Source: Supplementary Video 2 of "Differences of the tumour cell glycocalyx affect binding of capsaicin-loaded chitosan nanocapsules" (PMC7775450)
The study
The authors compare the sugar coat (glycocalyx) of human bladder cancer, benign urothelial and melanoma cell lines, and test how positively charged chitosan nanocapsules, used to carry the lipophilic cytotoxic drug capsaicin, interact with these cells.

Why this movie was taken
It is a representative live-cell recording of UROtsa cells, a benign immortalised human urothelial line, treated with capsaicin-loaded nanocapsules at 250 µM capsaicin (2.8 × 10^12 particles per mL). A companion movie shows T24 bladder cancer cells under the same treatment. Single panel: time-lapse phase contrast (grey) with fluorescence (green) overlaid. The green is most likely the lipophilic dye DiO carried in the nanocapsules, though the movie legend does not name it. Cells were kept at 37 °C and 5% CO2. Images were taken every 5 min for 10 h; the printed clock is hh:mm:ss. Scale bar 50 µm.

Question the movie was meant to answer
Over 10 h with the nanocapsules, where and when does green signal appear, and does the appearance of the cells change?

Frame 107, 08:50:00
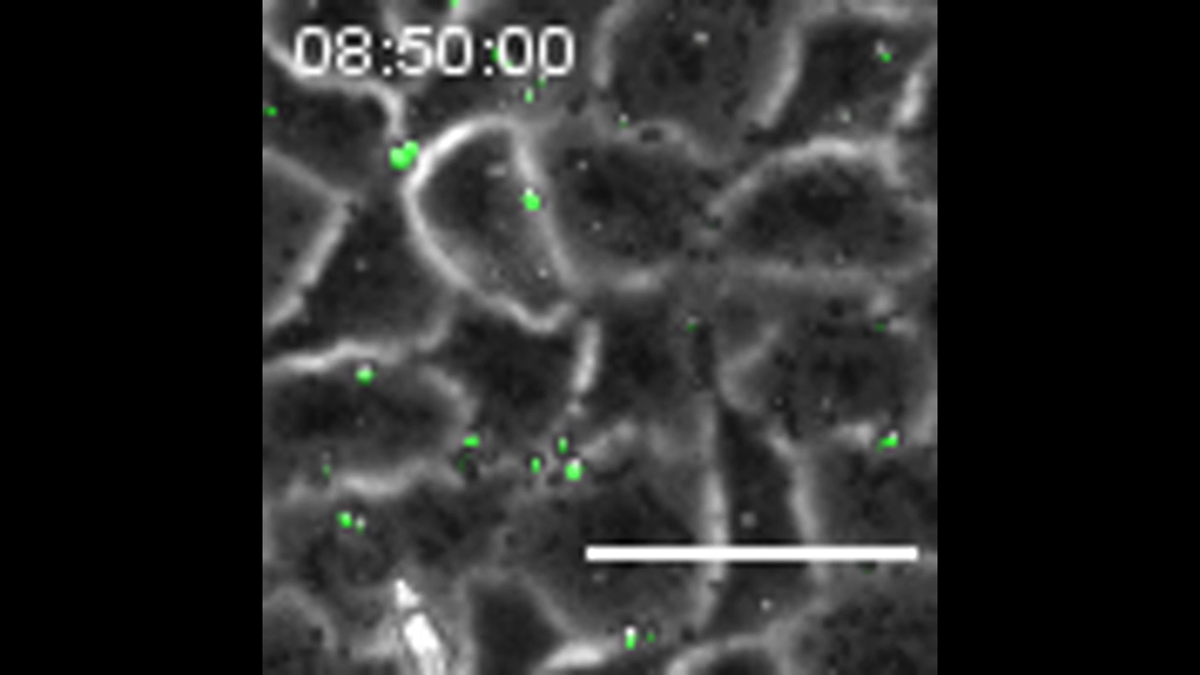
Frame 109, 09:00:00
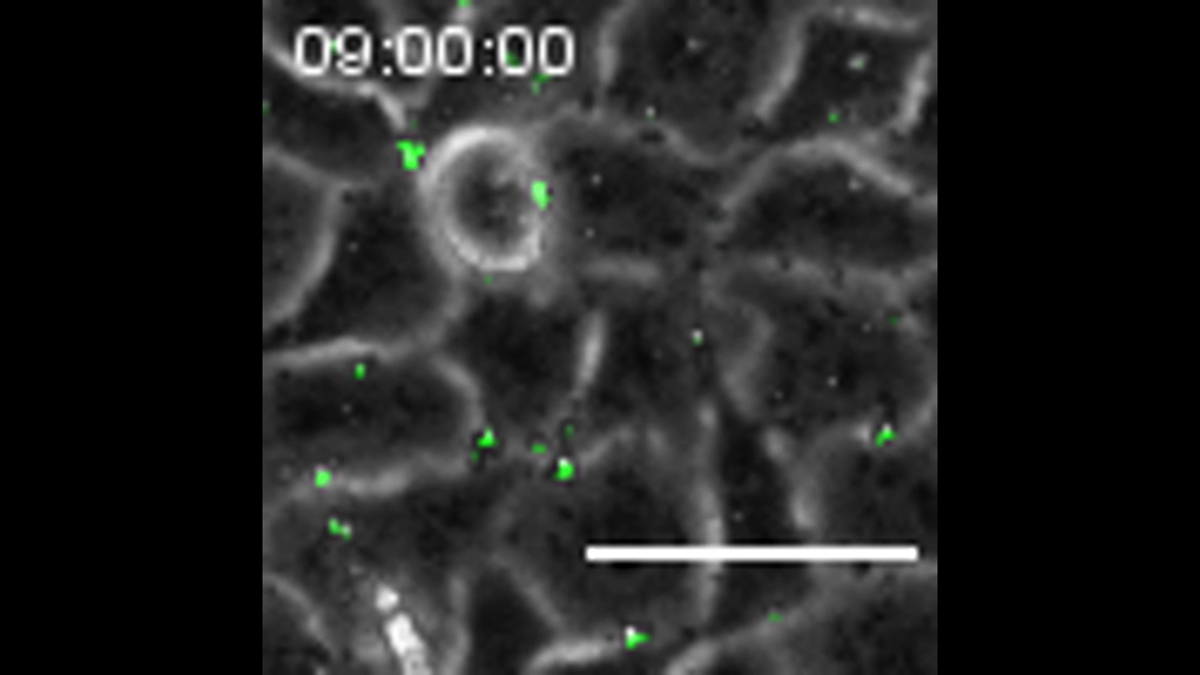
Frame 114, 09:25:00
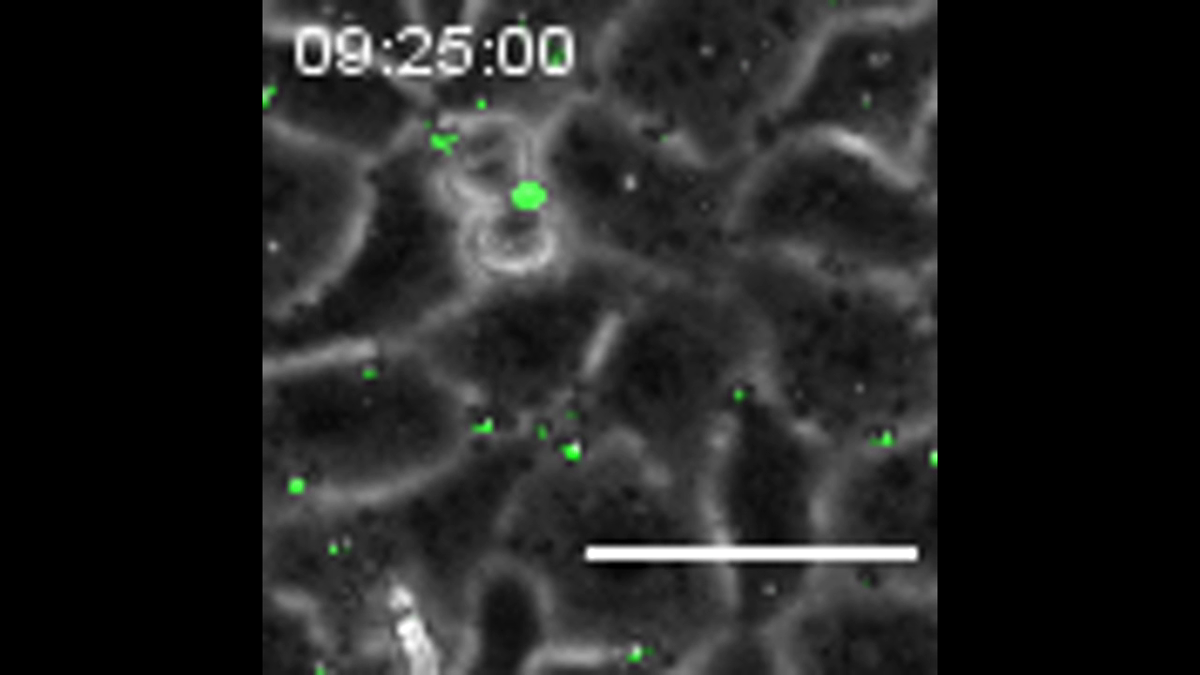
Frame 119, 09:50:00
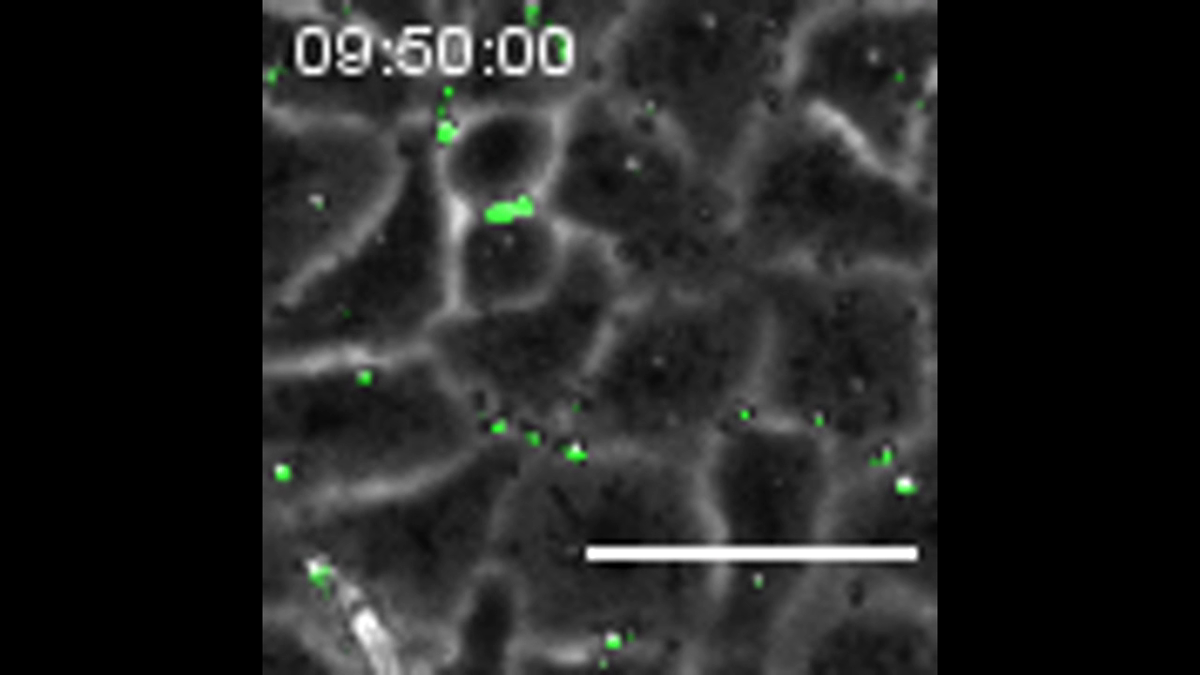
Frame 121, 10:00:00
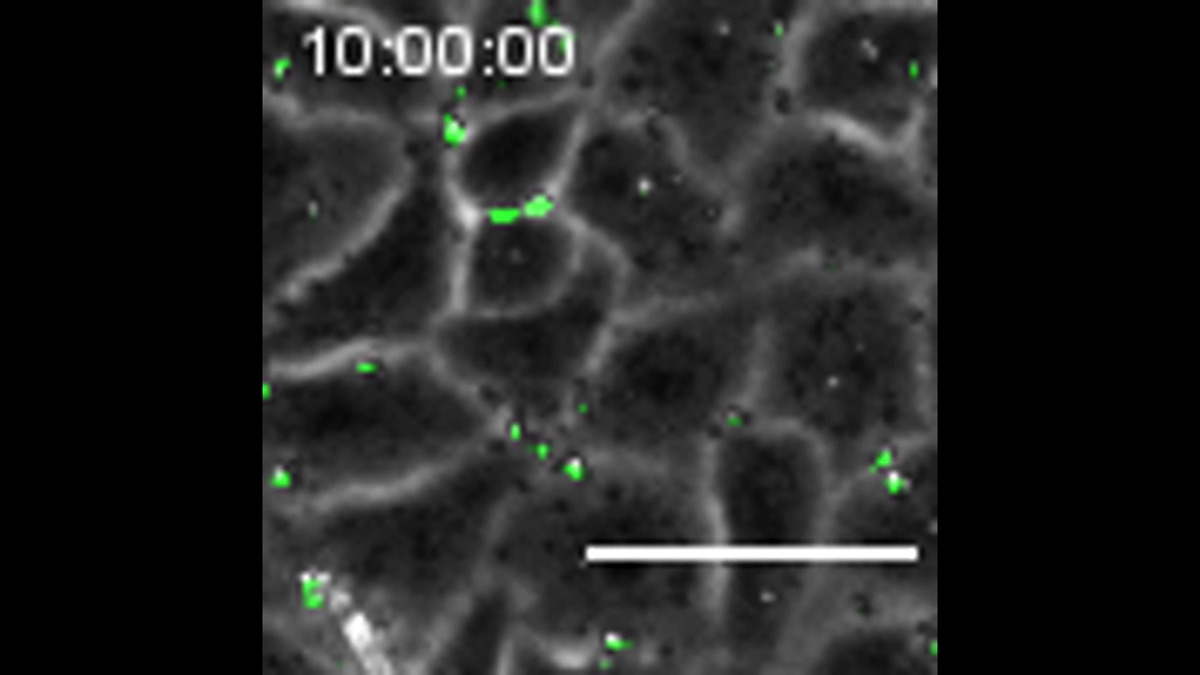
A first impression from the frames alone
Capsule label on the mitotic rim sits where the furrow forms, brightens sharply there and spreads along the new daughter contact. Seen: at 09:00-09:05 a small punctum lies about halfway down the rounded cell's rim. At 09:25 it is a large spot beside the cleft between the two lobes. By 09:40-09:50 it is a bar across the daughters' interface, and by 10:00 it is two spots. My earlier notes put the brightness rise near threefold in 5 min. The small visible punctum alone hardly accounts for this, so either new label arrived or label hidden below the display cut-off was gathered. Known: cortical flow moves surface material toward a cytokinetic ring, and endosomes collect near the bridge in other cells. Inference: cytokinesis may expose an otherwise invisible pool of bound capsules by concentrating it, then trap it between daughters where it could be shared or endocytosed. Against this: one division only, a focus change during splitting, a thresholded overlay, and in the companion T24 movie a punctum stayed at one pole.

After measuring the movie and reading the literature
Nanocapsule label brightens where one cell divides
In one dividing bladder-lining cell, a small spot of nanocapsule label on the cell edge becomes about three times brighter within 5 minutes, as the cell pinches in two beside it, and then stretches along the new border between the daughters.

This is one event: 1 of 1 labelled division in the benign urothelial movie and 0 of 3 in the cancer-line movie. The tests that would settle its cause (z-stacks, raw fluorescence, a surface quencher, myosin inhibition) cannot be run on these files.

The cell rounds up at about 09:00 and divides at 09:25. Before rounding, a small spot of nanocapsule label lies on the border shared with its right-hand neighbour. It stays on the rim, near the future furrow, though allowing for placement error the offset could be 1-36 degrees. In the frame in which the furrow appears, visible label rises from 36k to 118k. It stays high, stretches along the daughters' contact and is two spots by 10:00. The first reader's description is right.

The rise is not noise. Other spots changed by a median ratio of 0.99 in the same step. Only this one of 343 tracked steps exceeded 2.5-fold, and no other place in the field gained as much. Saturation cannot create a 2.4-fold larger area.

A rounded cell is tall, so its rim may have been out of focus. That is not the whole answer: the site showed 23k while the cell was flat and 122k once the daughters were flattening. But in one T24 division visible label rose from 7k to 28k during elongation, away from the furrow, so shape change can matter. Label folded into view from the cell top remains possible.

The reader inferred that division gathers an unseen pool and traps it. Timing, place and persistence fit gathering. The pool is not demonstrated: a low threshold reveals almost nothing more beforehand, yet whole-cell visible label rose from 52k to 142k, so the extra label was hidden, out of plane or newly arrived. Five-minute frames show no stream, and chance arrival is open.

In T24, label at the cleft never exceeded 21k, against 96-118k here. Labels there can brighten by merging without division. Line difference and chance cannot be told apart.

The paper's passages found by keyword, Fig. 4 and the supplement do not describe label at division. Beads on dividing Dictyostelium always move to the furrow; cationic silica in HeLa lies mostly between the poles in anaphase, then scatters. What is new is the lasting bar of drug-capsule label in one human urothelial division.

Verdict: real event, probably an ordinary mechanism, single case, cause untested.

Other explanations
1. Height or focus change (about 30%). FOR: a rounded cell's rim may lie above the focal plane; the spot at the cell's other edge also recovered at 114; in T24 division B visible label rose from 7k to 28k as the cell elongated, with the label at a pole and shoulder rather than the furrow, so shape change alone may raise visible label. AGAINST: 23k when this cell was flat, 122k when daughters were flattening; no field-wide focus or gain step. Label on the cell top or vertical walls folded into view is not excluded.

2. Chance arrival, or fusion with a loose aggregate or the neighbour's label (about 20%). FOR: label is still arriving (green area 2,639 px at frame 111, 4,507 at 121); the whole-cell total rose; T24 spots merge without division. AGAINST: only event of its size in this movie; no visible source of about 80k; the nearby left cluster rose rather than being consumed.

3. Display effect (about 5%). Gray under the spot fell from 122 to 94, raising the ceiling on green excess from about 133 to 161. That cannot give a 2.4-fold area rise, though a display cut-off could exaggerate a smaller one.

4. Endosomes gathering at the midzone: a version of the best explanation, not separable here.

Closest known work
Nearest: PMC6562445 (relevant passages opened). Carboxylated 0.5-6.4 µm beads on dividing Dictyostelium 'always moved toward the cleavage furrow', explained by cortical flow. Same: foreign particles at the surface end at the furrow. Differs: amoebae, larger beads, no drug carrier, no brightness jump or bar at a daughter contact.

PMC8781846 (relevant passages opened): cationic silica nanoparticles in HeLa. In anaphase most particle-laden endolysosomes lie midway between the poles, then scatter through the daughters. Same: cationic particles near the division plane. Differs: internal, and scattered afterwards.

PMC3749163 (search abstract only): mitochondria recruited to the HeLa furrow; a different cargo.

Left as new: one human urothelial cell in which drug-capsule label brightens at the furrow and stays as a bar between daughters for 35 min, to the end of the movie.

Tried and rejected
Field-wide focus or gain step: rejected. Single-frame glitch: rejected, eight frames persist. Simple redistribution of already visible label: rejected, whole-cell disc 52k to 142k. Dim pool around the rounded cell: not found at threshold 15, but an upstream cut-off could hide one. Transfer from the left cluster: rejected, its signal rose. Precise equatorial placement: not supported, 1-36 degrees with placement error. T24 cleft test: negative, 0 of 3; cleft disc 4k, up to 14k and up to 21k. T24 jumps without division: one is two visible spots merging, another lies at the frame edge. T24 disc test: 8 frame-steps had a rise above 70k (14,040 disc-steps tested), all in the upper right, where a large aggregate moves, so it is not a clean control there. Tracing the spot to a granule seen inside the cell from about 04:00: plausible, not proven.

